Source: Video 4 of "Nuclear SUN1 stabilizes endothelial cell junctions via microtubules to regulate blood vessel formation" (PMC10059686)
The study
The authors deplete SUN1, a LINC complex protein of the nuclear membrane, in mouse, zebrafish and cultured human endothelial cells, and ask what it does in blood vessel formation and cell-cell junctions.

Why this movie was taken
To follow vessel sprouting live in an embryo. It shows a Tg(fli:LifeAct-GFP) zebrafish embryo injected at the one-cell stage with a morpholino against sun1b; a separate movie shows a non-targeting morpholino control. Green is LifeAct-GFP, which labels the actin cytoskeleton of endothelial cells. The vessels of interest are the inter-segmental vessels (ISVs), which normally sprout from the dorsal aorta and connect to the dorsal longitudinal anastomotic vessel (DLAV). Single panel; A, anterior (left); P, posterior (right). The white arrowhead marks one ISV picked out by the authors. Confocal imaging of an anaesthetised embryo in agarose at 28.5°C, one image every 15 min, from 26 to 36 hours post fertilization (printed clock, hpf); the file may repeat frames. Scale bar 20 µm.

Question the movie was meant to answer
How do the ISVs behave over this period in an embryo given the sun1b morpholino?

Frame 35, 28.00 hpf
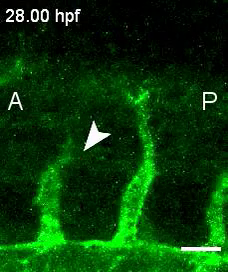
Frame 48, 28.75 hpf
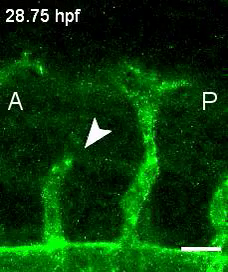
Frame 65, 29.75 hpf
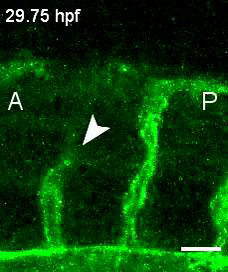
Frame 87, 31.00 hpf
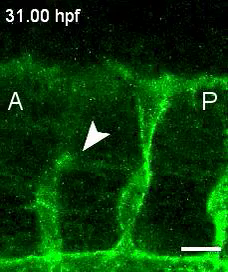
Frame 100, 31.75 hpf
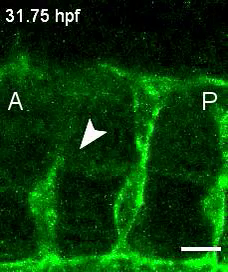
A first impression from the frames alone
One sprout rounds up but never passes the probable myoseptum, while two neighbours round up and then climb. Frames and notes: each sprout has a single-time-point actin-filled compaction (middle 26.50, marked 27.75, youngest 30.00 hpf). The middle sprout reaches dorsally about one hour later and the youngest is near DLAV level by 31.75. The marked sprout's body stays below the faint line for eight more hours and only a thin process crosses it. Established: the lead cell in normal ISVs typically divides near this level and one daughter climbs on. Inference: the defect may be a failed post-division step, with no daughter taking the tip position or its nucleus and body failing to cross the boundary, rather than a general lack of protrusion. General delay or a barrier local to that segment would look similar.

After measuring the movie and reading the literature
A stalled vessel sprout rounds up, probably dividing
In one zebrafish embryo with reduced sun1b, two growing vessels briefly rounded up at the same height as if dividing; one then reached the top of the trunk within about an hour and a half, while the other made no lasting progress for the next eight hours.

Inter-segmental sprouts leave the zebrafish aorta with one leading cell, which often divides on the way up. Did the sprout marked by the authors fail after such a division? The decisive test, a nuclear marker followed in several morphants and stage-matched controls, cannot be run here, so the cause stays open.

What is seen is a contrast between two sprouts in one embryo. Among 41 distinct images, the middle sprout at 26.50 hpf and the marked sprout at 27.75 hpf each become a smooth, actin-filled body for one image (bright fraction 0.61 from 0.37, and 0.34 from 0.06), without matching jumps in the neighbours. Their tops then lie at the same height, y 159 and 163, near a faint line that is probably the myoseptum. The middle sprout is near the dorsal side by 28.0 hpf; the marked one makes no lasting gain to 36 hpf. So 1 of 2 readable sprouts climbs after rounding. The youngest cannot be counted: it is cut by the frame edge, stays bright for about an hour, and its upper part enters the field as the embryo drifts.

Mitosis is the likely cause of the rounding, as ISV tip cells round when dividing, but contraction is possible. One of two control ISVs shows a weaker, slower event of this kind in its basal body. The control starts too late to show the climb.

Two measurements go against the first reader. The marked sprout was 9-12 µm broad up to and above the line before rounding, so 'never passes' is too strong; this part thinned only later. Its tip also stopped gaining at 27.00 hpf, before rounding. One goes against the opposite view that it had already failed: the middle sprout had likewise barely advanced before its own rounding. Timing therefore does not decide.

One addition: the marked sprout compacts again in the last image, 36.00 hpf. This may be a second mitosis, retraction or death.

The paper reports and counts such failed ISVs (Fig. 3G-H). It also marks the middle ISV as not connecting, so the comparison vessel is not normal. The passages read do not discuss rounding, division or the myoseptum. In uxt morphants, tip cells are already known to begin dividing and then not cross the myoseptum; aquaporin mutants keep division but migrate slowly. What remains new is one sun1b-morphant sprout with that appearance.

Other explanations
1. Failed post-division step, no daughter taking the tip (first reader; about 0.3). For: both readable sprouts were alike until rounding and parted after it; the marked sprout's broad front thinned afterwards; a known LINC role in nuclear movement in other cells (review). Against: 1 sprout of each outcome, no nuclear marker, control cannot show the step.

2. Local barrier or missing guidance in that segment, unrelated to sun1b (about 0.2; one form of 'not tied to division'). For: the posterior neighbour climbs and dorsal signal appears on the anterior side from 28 hpf. The paper counts morphant failures at group level (Fig. 3H), which favours sun1b for the class but not for this vessel.

3. General delay (about 0.05). Against: no lasting gain for 9 h.

4. Compactions are contraction or retraction, not mitosis (about 0.25). For: the source model has raised RhoA contractility and sprout retraction after SUN1 loss (Fig. 8). Against: the middle sprout compacts and then grows. The 36.00 hpf event could be mitosis, retraction or death.

5. Upper part outside the optical stack (about 0.1). The process is dim; live stack depth was not found in the passages read.

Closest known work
PMC4325377 (UXT; opened). Nearest. uxt-morphant tip cells begin dividing at about 28 hpf and do not migrate over the horizontal myoseptum. Same: division, then no passage. Differs: gene, attributed to Notch, slower migration.

PMC11841990 (aquaporins; opened). Truncated ISVs, one class not crossing the myoseptum; similar numbers of tip and stalk divisions but slower migration. Differs: gene, mechanism.

PMC4610218 (opened). Mitotic rounding and actin in dividing ISV tip cells (n=15). Explains the compactions; no stall.

PMC5379027 (opened). Review of Costa et al. 2016: unequal division gives daughters of different motility. The original was not available.

PMC11144885 (LINC review; opened). Passages read give no post-division defect in ISVs.

Left as new: only the same appearance in one sun1b-morphant sprout, and its second compaction at 36.00 hpf.

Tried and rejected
Gain or saturation as cause of the compactions: rejected, jumps occur in one sprout at a time. Repeated frames: 41 distinct images used. Youngest sprout as a second climber: rejected, frame edge and drift. Video 3 as control for the climb: rejected, starts too late and its faint line lies lower relative to the vessels. My first reading that the marked stall clearly preceded rounding: withdrawn, because the sprout advanced until 27.00 hpf and its broad front reached above the line. Automatic body tops at 12 and 16 px width and late 'wide rows': discarded, they jump between images. Searches for this stall with SUN/LINC in ISVs found only the source paper and reviews.

